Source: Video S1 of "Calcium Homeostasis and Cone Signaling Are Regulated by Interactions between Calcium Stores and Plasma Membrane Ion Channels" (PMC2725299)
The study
The authors use fura-2 imaging and patch-clamp recording in isolated cells and retinal slices of larval tiger salamander (Ambystoma tigrinum) to study routes of calcium entry in cones.

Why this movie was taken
It shows one cone, apparently the large single cone of Fig. 4, superfused with 20 mM KCl to depolarise it and activate voltage-operated calcium entry; the related figure includes control and washout images. It serves as a comparison for a store-depletion movie. Dissociated cones have an ellipsoid, cell body and synaptic terminal, and usually lack the outer segment; no part is labelled in the frames. Single panel. Colour is the fura-2 340/380 nm ratio (bar 0 to 2; violet/blue low, red high; higher ratio means higher cytosolic calcium). 70 frames; imaging was generally at 0.5-4 Hz, but this movie's interval, the times of KCl on and off, and the scale are not given.

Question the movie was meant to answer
Does cytosolic calcium change when the cone is exposed to high KCl, and if so where, when and how does it differ between parts of the cell?

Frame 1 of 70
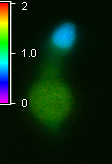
This is a single isolated cone, a neuron that signals with graded voltage rather than spikes. The compact, dye-rich end is probably the mitochondria-packed ellipsoid. A narrow neck joins it to a large rounded compartment, probably the nucleus-containing cell body, whose short taper at the far end may lead to the synaptic terminal. These identities are inferred from shape, and no outer segment is evident.

In the intact retina, darkness holds cones depolarised at about -40 mV, so L-type calcium channels stay partly open and sustain glutamate release; light hyperpolarises the cell and closes them. Pumps in the plasma membrane export calcium, while the endoplasmic reticulum and mitochondria take it up. Raising external potassium to 20 mM imitates dark-like depolarisation, so the test is where calcium rises and how well each compartment clears it.

The cone is already uneven: fura-2 reads roughly 0.7 in the presumed ellipsoid but about 1.2-1.4 in the cell body. Higher free calcium in the cell body is the simple reading, but local differences in dye behaviour, including dye trapped in mitochondria, could contribute, and the dimmer cell body gives a noisier ratio. KCl timing is unmarked, so I take this as a starting state, probably baseline.

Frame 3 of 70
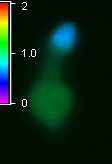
The cone appears to be clearing calcium, not admitting more of it. Over three successive frames the fura-2 ratio falls stepwise in the cell body, from about 1.3 to about 1.05. It also drops in the neck and the terminal-side taper, and slightly in the presumed ellipsoid, to about 0.66. The cell body stays higher than the ellipsoid, and no wave or hot spot crosses it, as expected if extrusion and store uptake outpace entry throughout the cell.

Frame 1 was therefore not a steady baseline, as I had assumed: the cone was probably still recovering from an earlier calcium load, perhaps from handling, a previous stimulus or a brief depolarisation. If an unseen outer segment survives, the excitation light could also hyperpolarise the cone and close L-type channels. A start-up drift in illumination is unlikely, because it would scale every compartment alike, whereas the cell body loses about a fifth of its ratio and the ellipsoid only about 4%. There is no sign yet of a KCl response.

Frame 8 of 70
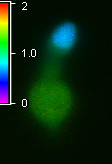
Calcium entry now outpaces clearance, first at the presumed synaptic end. The fura-2 ratio drifts down to about 1.0 in the cell body by frame 5. At frame 6 the terminal-side taper rises sharply, from about 1.05 to 1.3 at its far end, while the cell body stays near 1.0. By frame 7 the cell body has jumped to about 1.25 and the lower neck to about 1.2, where they hold, and the far taper has already slipped back to about 1.2. The presumed ellipsoid rises only slightly, to about 0.67.

This is probably the start of the KCl response, or a brief depolarisation just before it: L-type channels are known to be concentrated at cone terminals, and the thin taper has little volume to fill, so it should load fastest. Calcium could then diffuse into the cell body, join entry through local channels, or be amplified by store release. The ellipsoid's small rise fits sparse entry and mitochondrial buffering.

The order rests on one frame in a dim region, and KCl may simply have reached that end first. The cell body has only regained its frame 1 level, so a larger, sustained rise would make the case stronger.

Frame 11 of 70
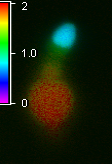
The cone is now taking up calcium far faster than it can clear it, which makes the KCl-response reading much stronger. The fura-2 ratio in the cell body climbs at every frame, from about 1.2-1.3 to 1.4, 1.6 and then roughly 1.8-1.9, well past its frame 1 level. The terminal-side taper leads again: it had fallen back to the cell body's level by frame 8, then pulls ahead at frames 9 and 10. The rise then fills the cell body and reaches up the neck, where it fades toward the presumed ellipsoid, which gains only about 0.1.

This gradient fits L-type entry concentrated near the synapse, with calcium diffusing outward or further channels and store release adding to it; the ratio alone cannot separate these. Slow-inactivating channels would allow such a continued climb, though KCl may still be washing in. The ellipsoid is probably protected by mitochondrial uptake and distance, but dye trapped in mitochondria could hide part of its rise. The earlier step at frames 6-8 was at most a small prelude.

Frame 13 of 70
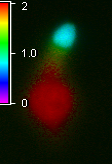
The cone's calcium load is still growing, so entry plus any store release still exceeds clearance. The fura-2 ratio reaches the top of the scale in the centre of the cell body at frame 12 and across nearly all of it by frame 13. The near part of the taper is now just as high, so its lead is no longer readable. The lower neck follows to near 2, and the upper neck climbs from about 1.3 to about 1.45.

All levels of the neck rise in the same frames, each by less the nearer it lies to the presumed ellipsoid. Calcium diffusing up from the loaded cell body would give such a gradient, but so would local channels that thin out toward the ellipsoid, and the advance of the highest zone is not by itself proof of a travelling front. The presumed ellipsoid gains only slightly, to about 0.8, leaving a steep step at its border. Mitochondria there may capture arriving calcium, but blur from this dye-rich end could also lower the neighbouring neck's ratio.

With the cell body at the display limit, a further rise or plateau there would not show in the ratio.

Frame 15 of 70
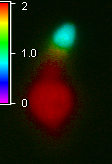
The cone is still gaining calcium, and the high-calcium zone now fills most of the neck. The fura-2 ratio reaches the top of the scale through the lower neck at frame 14 and the mid-neck by frame 15. Only a short band beside the presumed ellipsoid remains lower, rising from about 1.55 to 1.65. Diffusion from the loaded cell body, local entry or store release could each supply the neck.

The cell body's ratio cannot report more, but its brightness, which rose together with the ratio earlier in this climb, is still increasing, and its dim margins and the far part of the taper also cross the limit. Cytosolic calcium inside is therefore probably still climbing. Light at the margins mixes with background, so the wider saturated outline is not good evidence of swelling.

The presumed ellipsoid creeps up only to about 0.84, even with highly loaded cytoplasm nearby. Mitochondria and local pumps could be holding it down, although compartmentalised dye would also mute its reading. Clearance has not visibly caught up anywhere.

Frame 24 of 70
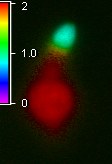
The cone now holds its calcium load at a steady level. The band of neck beside the presumed ellipsoid, which never reaches the display limit, stops rising at frame 16 and stays near 1.7. The cell body's ratio is clipped, but its brightness, which rose with the ratio during the climb, also levels off from frame 16. Entry and removal are therefore probably close to balance across the cell, and the plateau is not simply a product of the display limit.

The standing step beside the ellipsoid suggests that calcium arriving from the neck is removed about as fast as it comes, by mitochondria or membrane pumps, although blur from the dye-rich ellipsoid also shapes the border. The ellipsoid is not sealed off: its fura-2 ratio creeps from about 0.84 to about 0.9, throughout rather than as a wave, so slow inward leakage or sparse local entry slightly outpaces clearance there. Mitochondrial dye reporting their own uptake could add to this.

Sustained entry through slowly inactivating L-type channels fits a held load, with store release possibly helping.

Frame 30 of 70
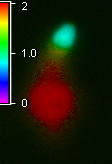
The cone's calcium balance has tipped slightly toward removal. The fura-2 pattern holds through about frame 27. By frame 30 the neck beside the presumed ellipsoid falls from about 1.7 to about 1.55, and the mid-neck and far taper drop to about 1.8-1.85. The cell body's ratio is still almost entirely clipped, but its brightness, which rose with the ratio during the climb, dips over the same frames, so it is probably losing calcium too. The thin parts come off the limit first because they were nearer to it, so their visible lead does not show that they clear faster.

The fall is small so far. Slow or calcium-dependent inactivation of L-type channels, stronger extrusion during continued KCl, or the start of KCl washout would all look like this.

The presumed ellipsoid has stopped creeping up and slips slightly, from about 0.9 to about 0.87, as expected if its supply from the neck is weakening.

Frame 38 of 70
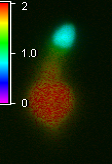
The cone is now clearly losing calcium, with removal exceeding entry from the taper to the neck. The small fall seen by frame 30 did not run on: through frame 36 the neck beside the presumed ellipsoid holds near 1.55-1.6, the ellipsoid stays at about 0.87 and the cell body remains at the display limit, so entry and clearance were balanced at a slightly lower load.

The real fall begins at frame 37, when the cell body starts to leave the limit. By frame 38 its fura-2 ratio is about 1.9, the lower neck and taper read about 1.6-1.7, and the neck beside the presumed ellipsoid is nearer 1.4. The speckle is probably pixel noise around the limit, not calcium microdomains.

Such a rapid, nearly cell-wide drop fits KCl washout, with repolarisation closing L-type channels while pumps and stores keep removing calcium; slow inactivation alone explains its abruptness less well. All parts turn down within a frame or so, so no compartment clearly leads. The presumed ellipsoid eases only to about 0.84, perhaps because mitochondria release calcium slowly.

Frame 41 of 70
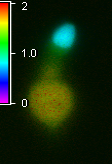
The cone keeps exporting and sequestering calcium faster than it admits it, and its cell body is now clearly back within the readable range. The fura-2 ratio there falls from about 1.9 to about 1.7 at frame 39, pauses at frame 40, then drops to about 1.6 by frame 41. During the pause the far taper regains about 0.1 before falling again, so a brief renewed entry at the presumed synaptic end is possible, although the region is dim.

The fall is cell-wide: by frame 41 the terminal-side taper reads about 1.45, the mid-neck about 1.35 and the neck beside the presumed ellipsoid about 1.2. They started lower than the cell body and lose a similar share of their load, so no part clearly clears ahead of the others. This strengthens the washout reading, with L-type channels mostly closed. In other work, plasma-membrane calcium ATPase is reported as the main exporter in photoreceptor terminals, while mouse cone pedicles also carry a sodium-calcium exchanger at their active zones [PMC2774461]; their shares, and that of endoplasmic reticulum uptake, cannot be separated here.

The presumed ellipsoid slips only to about 0.8, and shows no rise as the cytoplasm empties, so no large calcium transfer into it is evident.

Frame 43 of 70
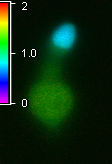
The cone has now cleared most of its calcium load. The cell body's fura-2 ratio drops from about 1.6 to 1.4 at frame 42 and about 1.3 at frame 43, back to its frame 1 level but still above the roughly 1.0 reached just before the KCl response. The second step looks smaller, as expected if pumps slow when their substrate falls, though two steps cannot establish a time course. Because fura-2 compresses high calcium, the real fall was probably steeper earlier.

The mid-neck and terminal-side taper are near 1.15-1.2, and the neck beside the presumed ellipsoid is near 1.05, so the compartments are converging. Cell body, neck and taper shed their load at nearly the same pace, as expected of membrane pumps and stores working all along the cell. This smooth return suggests that the cone's clearance machinery survived the load, with L-type entry now small.

The presumed ellipsoid also declines, to about 0.74, near its pre-response level. Calcium is therefore probably being exported or taken into endoplasmic reticulum, rather than simply redistributed toward the ellipsoid.

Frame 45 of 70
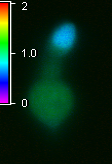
The cone has returned to about its pre-KCl calcium level, so its clearance machinery has removed essentially the whole visible load. The cell body's fura-2 ratio falls from about 1.27 to 1.15 at frame 44 and about 1.0 at frame 45, matching the level just before the response. The neck and terminal-side taper are slightly lower, near 0.9-1.0, and the presumed ellipsoid slips to about 0.69.

The steps of roughly 0.1 show no clear levelling yet, so pumps still outpace entry and calcium may drop below the earlier level. That would fit either extra exclusion of calcium left over from the load or a starting level that had not fully settled.

The cell body still reads above the ellipsoid, but only by about 0.3, against about 0.6 in frame 1. The gap shrinks as the cell body clears, so much of it probably reflects calcium in the cell body; a fixed difference in dye behaviour can explain only part. The ellipsoid shows no late rise, so any mitochondrial calcium release is too slow or small to register.

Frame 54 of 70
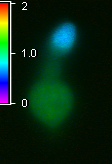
The cone first overshoots its recovery, then begins to gain calcium again. Clearance carries the cell body's fura-2 ratio below its pre-KCl level, from about 1.0 to about 0.85 at frames 49-51, where it levels off. The presumed ellipsoid dips to about 0.64. So the 1.0 before the response was not the cone's floor: either it had still been settling, or extrusion stayed elevated after the load.

Entry or release then overtakes clearance. By frame 53 the cell body is back near 1.0, and by frame 54 near 1.1, with the neck rising alongside and the ellipsoid regaining only about 0.04. The terminal-side taper matches the cell body in the trough and keeps pace with it during the rise, so this time no synaptic lead is evident.

The gain is about a quarter of the cell-body ratio and is concentrated in the cell body, taper and neck, as in the main response, so it probably reports calcium. A brief depolarisation, some renewed KCl or store release could start it. The rise is still small, so its size and persistence will matter.

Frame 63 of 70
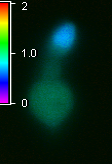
The cone does not mount a second large calcium response; it settles back to a low resting level. The cell body's fura-2 ratio drops from about 1.1 to 1.0 at frame 55, holds there to frame 57, sinks to about 0.88 at frames 59-60, and is near 0.92 by frame 63. The neck follows, and the presumed ellipsoid eases back to about 0.66. The frame 54 rise was therefore brief, so a second lasting KCl exposure is unlikely.

A brief spontaneous depolarisation or a small store release could cause such a bump, with the terminal-side taper losing its calcium fastest. Drift in illumination or background is a poor explanation: the cell body loses about 19% of its ratio and the ellipsoid about 4%, while the cell-free area stays steady. The small step at frames 6-8 had the same pattern and was probably also a real calcium change.

Entry and clearance now roughly balance, slightly below the pre-KCl level, so the load left no lasting calcium elevation. The gap between cell body and ellipsoid has narrowed to about 0.25, as expected if it mainly follows cell-body calcium.

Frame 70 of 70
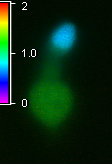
The cone ends the movie gaining calcium again. The terminal-side taper jumps first, at frame 65, from about 1.0 to as much as 1.3, while the cell body is still near 1.07. At frame 66 the cell body reaches about 1.2 and the taper has fallen back, much as at frames 6-7. The cell body then dips to about 1.07 at frame 68 and returns to about 1.2 by frame 70, with the taper again ahead at frame 69. The neck follows, and the presumed ellipsoid regains only about 0.04. Each bump is as large as the earlier small ones, but coming in succession they keep calcium raised, so my last note's settled balance did not last.

Repeated brief depolarisations opening L-type channels near the synapse would give this order, and store release could add to it, but the movie ends too soon to tell. The taper's jump is centred on the cell's synaptic end and fades beyond it, with the distant background unchanged, so the glow past the taper is probably blurred light from the terminal region and not background drift.

The main response remains clear: a large, reversible calcium load in the cell body, taper and neck, probably through KCl-driven L-type entry, with only a small rise in the ellipsoid.

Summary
A cone's cytosolic calcium reflects entry through voltage-operated channels and store release, set against membrane pumps and uptake by endoplasmic reticulum and mitochondria. Compartments here are identified by shape, and times are frame numbers because the interval is unknown.

The cone began with a fura-2 ratio near 1.3 in the cell body and 0.7 in the presumed ellipsoid, then fell to about 1.0 and 0.63. After a small step at frames 6-8, calcium climbed steeply from about frame 9. The cell body reached the display limit at frames 12-13, and most of the neck by frame 15. The load levelled off at frame 16, stepped down slightly at frames 28-30 and held there to frame 36, while the ellipsoid peaked at only 0.9. From frame 37 clearance exceeded entry, returning the cell body to about 1.0 by frame 45 and 0.85 by frames 49-51. Small bumps followed at frames 54, 66 and 70, each reaching 1.1-1.2. KCl-driven L-type entry, then washout, is the probable cause of the main response.

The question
Partly answered. Cytosolic calcium changes strongly and reversibly: the rise is clear at frames 9-16, the plateau at 16-36 and the recovery at 37-49. It is large in the cell body, terminal-side taper and neck, but the presumed ellipsoid gains only about 0.25. The taper leads at frames 9-10, then the cell body and the neck rise, the neck by less the nearer it lies to the ellipsoid. In recovery, cell body, neck and taper fall almost together, with half-recovery at frames 42-42.5, and the ellipsoid is slightly later, near 43. Linking this to KCl is inference, because its timing is unmarked and there is no channel blocker or calcium-free control here. Saturation hides the peak ratio, although the plateau also shows in the cell body's brightness and in the unsaturated upper neck. The unlabelled taper leaves the synaptic terminal's own response uncertain.

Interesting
1. A steep calcium step persists between neck and presumed ellipsoid at frames 15-27. Mitochondria and pumps may shield the ellipsoid, or it may simply have few channels. In the companion store-depletion movie the ellipsoid of a similar-looking cone doubles its ratio, from about 0.6 to nearly 1.2, rising after the cell body, so the dye there can report more than it does under KCl. The cause is less certain: trapped dye and blur could contribute, and zebrafish cones express little mitochondrial uniporter [PMC7206026]. Test with a mitochondrial calcium sensor, injected dextran-linked dye and a uniporter blocker.

2. The taper rises before the cell body at frames 9-10, and the same order appears in the small bumps at frames 6 and 65, though not at frame 54. In the store-depletion movie the taper instead lags and stays below the cell body, so the lead is not a fixed effect of thin shape or optics. This favours entry near the synapse. Confidence is moderate: the region is dim, few frames carry the order and KCl may arrive there first. Test with faster imaging, reversed flow, voltage-clamp steps and L-type or ryanodine-receptor blockers.

3. Calcium falls below its pre-response level at frames 49-51, then rises in brief bumps. These change the cell body by about a quarter and the ellipsoid by about 5%, with steady background, so they are probably real calcium changes. Spontaneous depolarisations or store release could drive them; confidence in the cause is low. Whether extrusion stays elevated after a load is also uncertain, because the initial level was unsettled. Test with long baselines, simultaneous voltage recording and plasma-membrane calcium-pump inhibition.

